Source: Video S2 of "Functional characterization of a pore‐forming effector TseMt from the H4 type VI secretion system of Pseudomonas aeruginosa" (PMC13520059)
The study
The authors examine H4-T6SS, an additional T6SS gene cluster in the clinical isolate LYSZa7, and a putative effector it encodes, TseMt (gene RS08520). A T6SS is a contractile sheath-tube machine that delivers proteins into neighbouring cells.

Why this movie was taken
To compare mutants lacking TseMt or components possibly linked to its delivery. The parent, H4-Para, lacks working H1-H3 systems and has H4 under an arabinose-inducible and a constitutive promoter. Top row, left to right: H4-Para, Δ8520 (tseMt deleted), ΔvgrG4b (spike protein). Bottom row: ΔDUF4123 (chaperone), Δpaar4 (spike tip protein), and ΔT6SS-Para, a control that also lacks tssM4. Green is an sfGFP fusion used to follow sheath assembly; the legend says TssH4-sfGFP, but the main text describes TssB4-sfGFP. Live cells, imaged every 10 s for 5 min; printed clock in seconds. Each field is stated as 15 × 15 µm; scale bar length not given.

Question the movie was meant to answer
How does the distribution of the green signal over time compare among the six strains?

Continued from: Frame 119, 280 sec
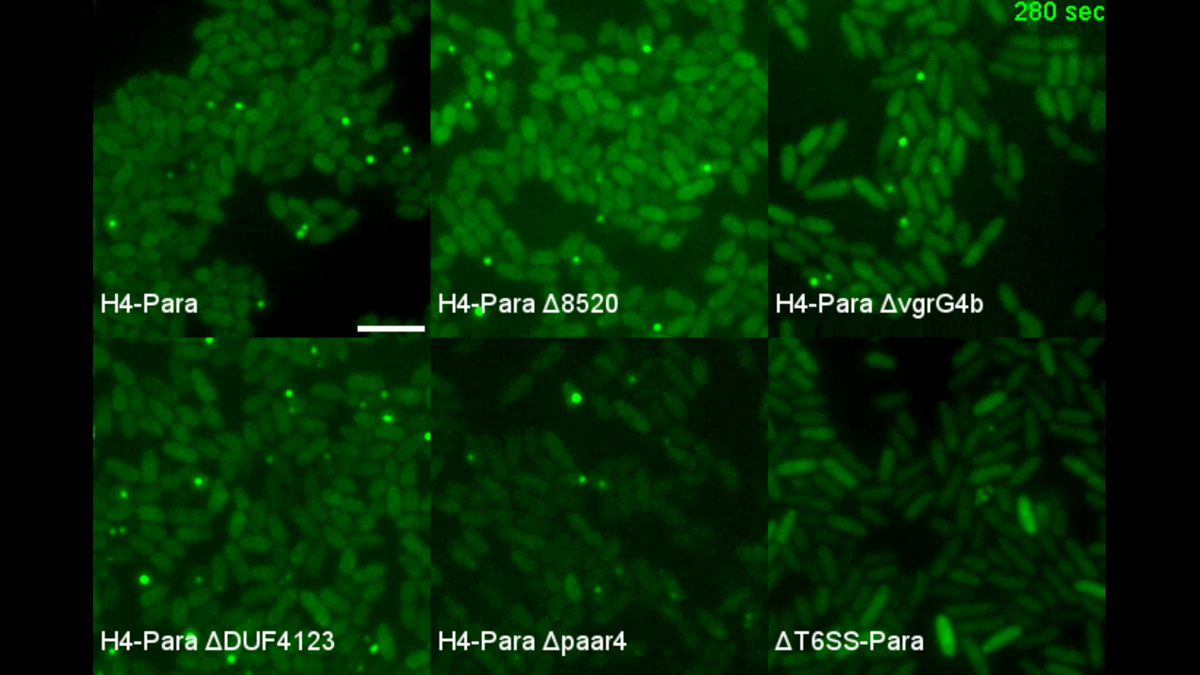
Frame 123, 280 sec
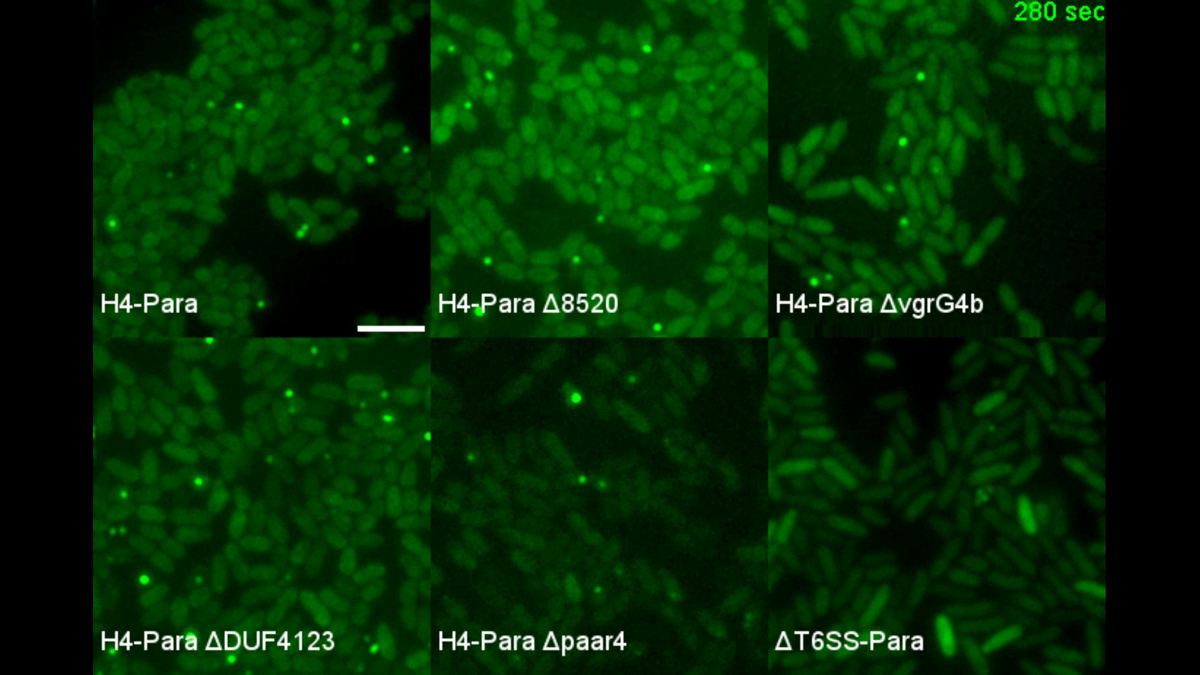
None of the six strains shows any biological change here, because the clock stays at 280 s and every focus and cell keeps its place. This is the same time point held on screen, so the stillness says nothing about how stable the H4 assemblies are.

The held view does show the state reached after nearly five minutes. The parent and all four single mutants still carry compact foci above a diffuse cytoplasmic pool, roughly six to fourteen clear foci per field, while ΔT6SS-Para remains mostly diffuse with a few faint puncta. Together with the turnover seen earlier, this suggests that TseMt, VgrG4b, the DUF4123 protein and PAAR4 are each dispensable for forming H4 foci. Other spike parts or cargo could substitute, but this movie does not test that. Δpaar4 now has the fainter field and fewer clear foci than it began with, whereas ΔDUF4123 and ΔvgrG4b have more; with one field each and unequal brightness, these trends are not strain differences yet. Whether these assemblies fire, or deliver an effector, remains unresolved.

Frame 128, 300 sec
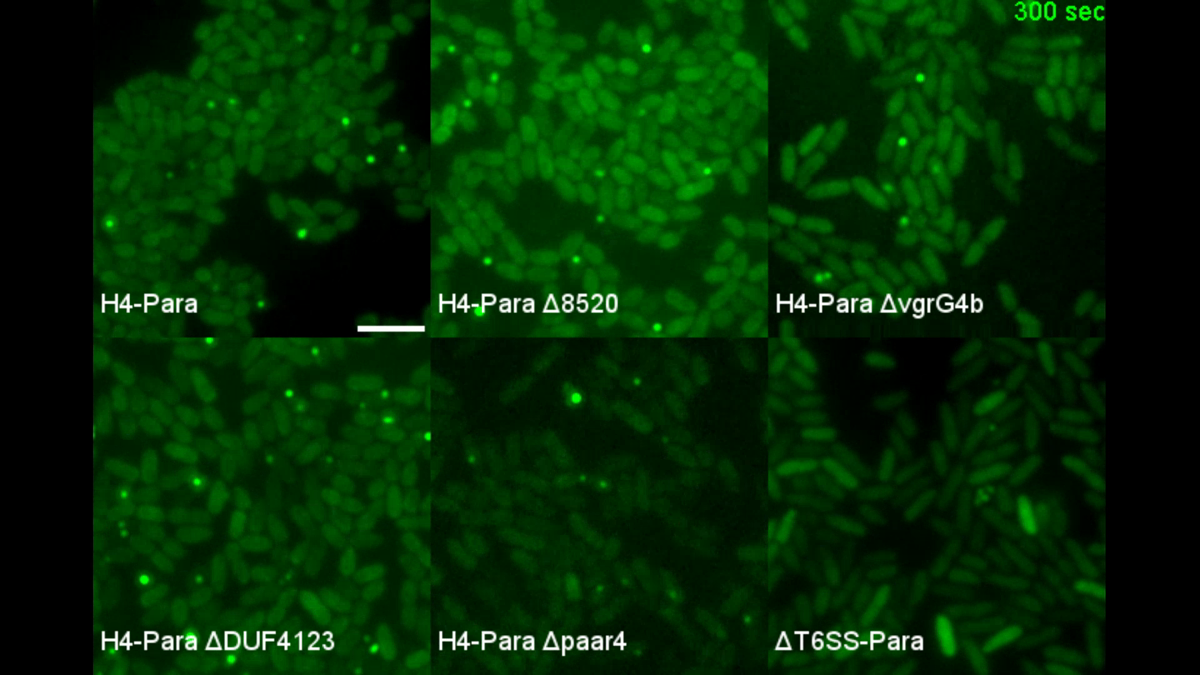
The H4 assemblies are still mobile as the five minutes end, with little clear net gain or loss. ΔDUF4123 now shows this too: a close pair near the colony's left side swings from level to upright while its surrounding cells hold still. Loosely held assemblies therefore occur in the parent and in all four single mutants.

The parent's isolated pair merges into one focus by 290 s and stays single, while one upper focus dims and shifts. The lower ΔvgrG4b pair draws together until nearly touching. In Δ8520, the focus that briefly extended near 270 s holds its place and becomes smaller and rounder, which fits a tilting or partly dismantled sheath but does not show contraction.

One Δpaar4 focus dims while its neighbour brightens, hinting at local turnover, though focus varies there. ΔT6SS-Para remains static and mostly diffuse. H4 assemblies thus probably need a TssM4-anchored machine but not TseMt or any one of these partners. Firing and effector delivery remain untested here.

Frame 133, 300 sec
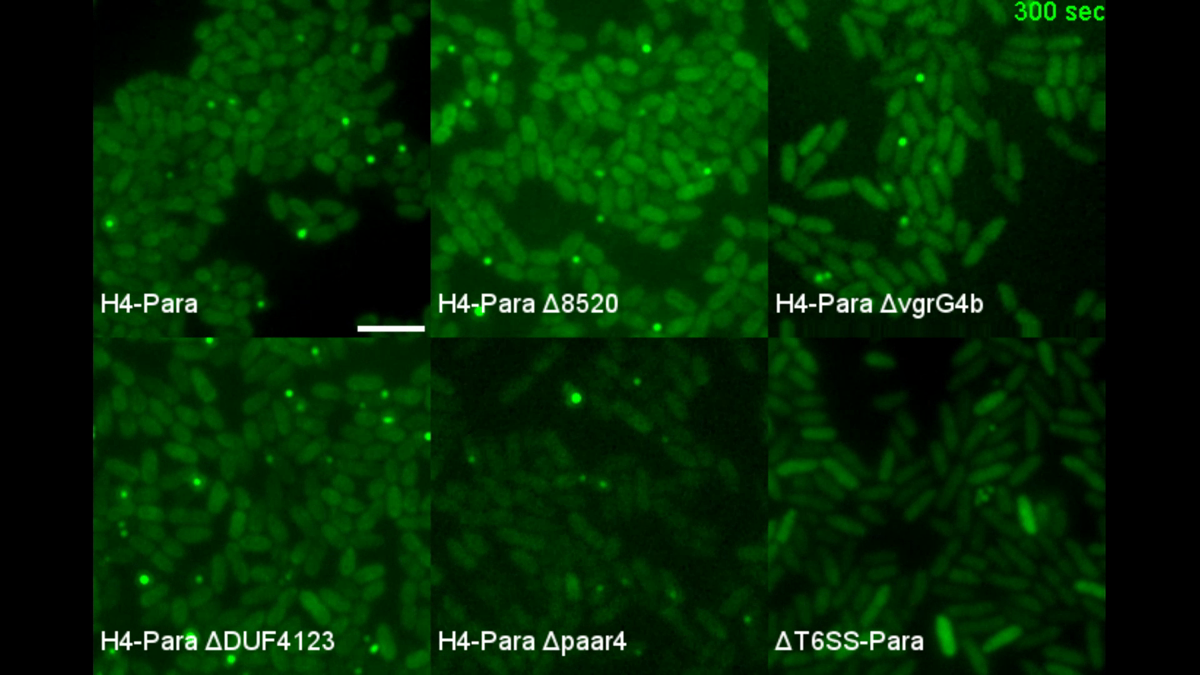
None of the six strains changes here, because the clock stays at 300 s and every focus and cell keeps its place. This is the final time point held on screen, so it says nothing about how stable the H4 assemblies are.

The held view does sharpen the control. One ΔT6SS-Para cell carries a cluster of small puncta while nearly all its neighbours, including the brightest, hold only diffuse fusion protein. Abundant fusion protein alone therefore does not produce foci, and the cluster, which has kept its place throughout, is more likely aggregated protein or a damaged cell than a set of working machines. The parent and the four single mutants instead carry compact, mostly single foci scattered among many cells. With the turnover seen earlier, this supports TssM4-dependent assembly that does not strictly need TseMt, VgrG4b, the DUF4123 protein or PAAR4. In other bacteria, including *P. aeruginosa*, removing T6SS components likewise leaves ClpV diffuse (PMC6394029). Smaller differences in assembly rate, and any role in loading or delivering TseMt, cannot be judged from these foci.

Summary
In well-studied T6SSs, a TssM-containing membrane complex anchors a baseplate, a sheath assembles around an Hcp tube, contraction fires the tube, and ClpV (TssH) recycles the sheath. Here, H4-Para cells and all four single mutants carried compact foci of tagged H4 protein above a diffuse pool. The companion TssB4-sfGFP movie of the parent shows long-lived, cell-wide rods, so these round foci more likely mark TssH4 on contracted sheaths than extending sheaths. New foci formed throughout, usually growing over 10-60 s: in Δ8520 mostly by 80 s, in the parent at 70-120 and 160-250 s, in ΔvgrG4b at 90-120 and 150-240 s, and in ΔDUF4123 at 20-60 s and after 100 s. Many then lasted minutes while moving inside still cells. One ΔvgrG4b cell showed the exchange directly: its cytoplasm dimmed to a third by 40 s beside an intense focus, then refilled as that focus shrank and vanished by 80 s. ΔT6SS-Para stayed mostly diffuse, with a few static puncta. No contraction was resolved; in *V. cholerae* it takes under 5 ms (PMC4632598), far below the 10 s interval.

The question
H4-Para, Δ8520, ΔvgrG4b, ΔDUF4123 and Δpaar4 all keep compact, changing foci above a diffuse pool, whereas ΔT6SS-Para stays mostly diffuse (compare 0, 80, 180 and 300 s). The movie clearly shows this contrast in these fields, so focus formation probably needs TssM4 but not TseMt, VgrG4b, the DUF4123 protein or PAAR4. It answers the quantitative comparison only partly. Clear foci per field stayed near ten in the parent, rose from about 4 to 14 by 70 s in Δ8520, from 1-2 to 6-7 in ΔvgrG4b and from 7 to 13 in ΔDUF4123, and fell from about 14 to 7 in Δpaar4. One field per strain, with unequal brightness, focus and display (Δpaar4 loses much of its sharpness), cannot make these strain differences. Firing and TseMt delivery are not tested.

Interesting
1. A focus can hold much of its cell's fusion protein. Besides the ΔvgrG4b cell, one bright parental cell lost nearly half its diffuse signal between 10 and 60 s as a large focus formed. I am confident of the reversible exchange in the first case and moderately so in the second. Photobleaching a focus and its cytoplasm separately would measure it.

2. Many foci last minutes yet shift, pivot or merge within still cells, in the parent and every single mutant. In *V. cholerae*, spent sheaths leave their attachment site (PMC5797969) but are dismantled within tens of seconds (PMC4632598), so the long-lived ones could be slowly recycled sheaths, repeated firing at one place, or aggregates. The motion is clear (high confidence), its cause is not (low). Two-colour TssB4 and TssH4 imaging at about 1 s would test it.

3. The brightest ΔT6SS-Para cells stay diffuse, while one dimmer cell holds clustered, static puncta. Abundant fusion protein alone therefore does not drive focus formation, and the cluster may be aggregation or damage. Confidence is moderate for the first point and low for the second. Restoring tssM4 and adding a viability dye would test both.

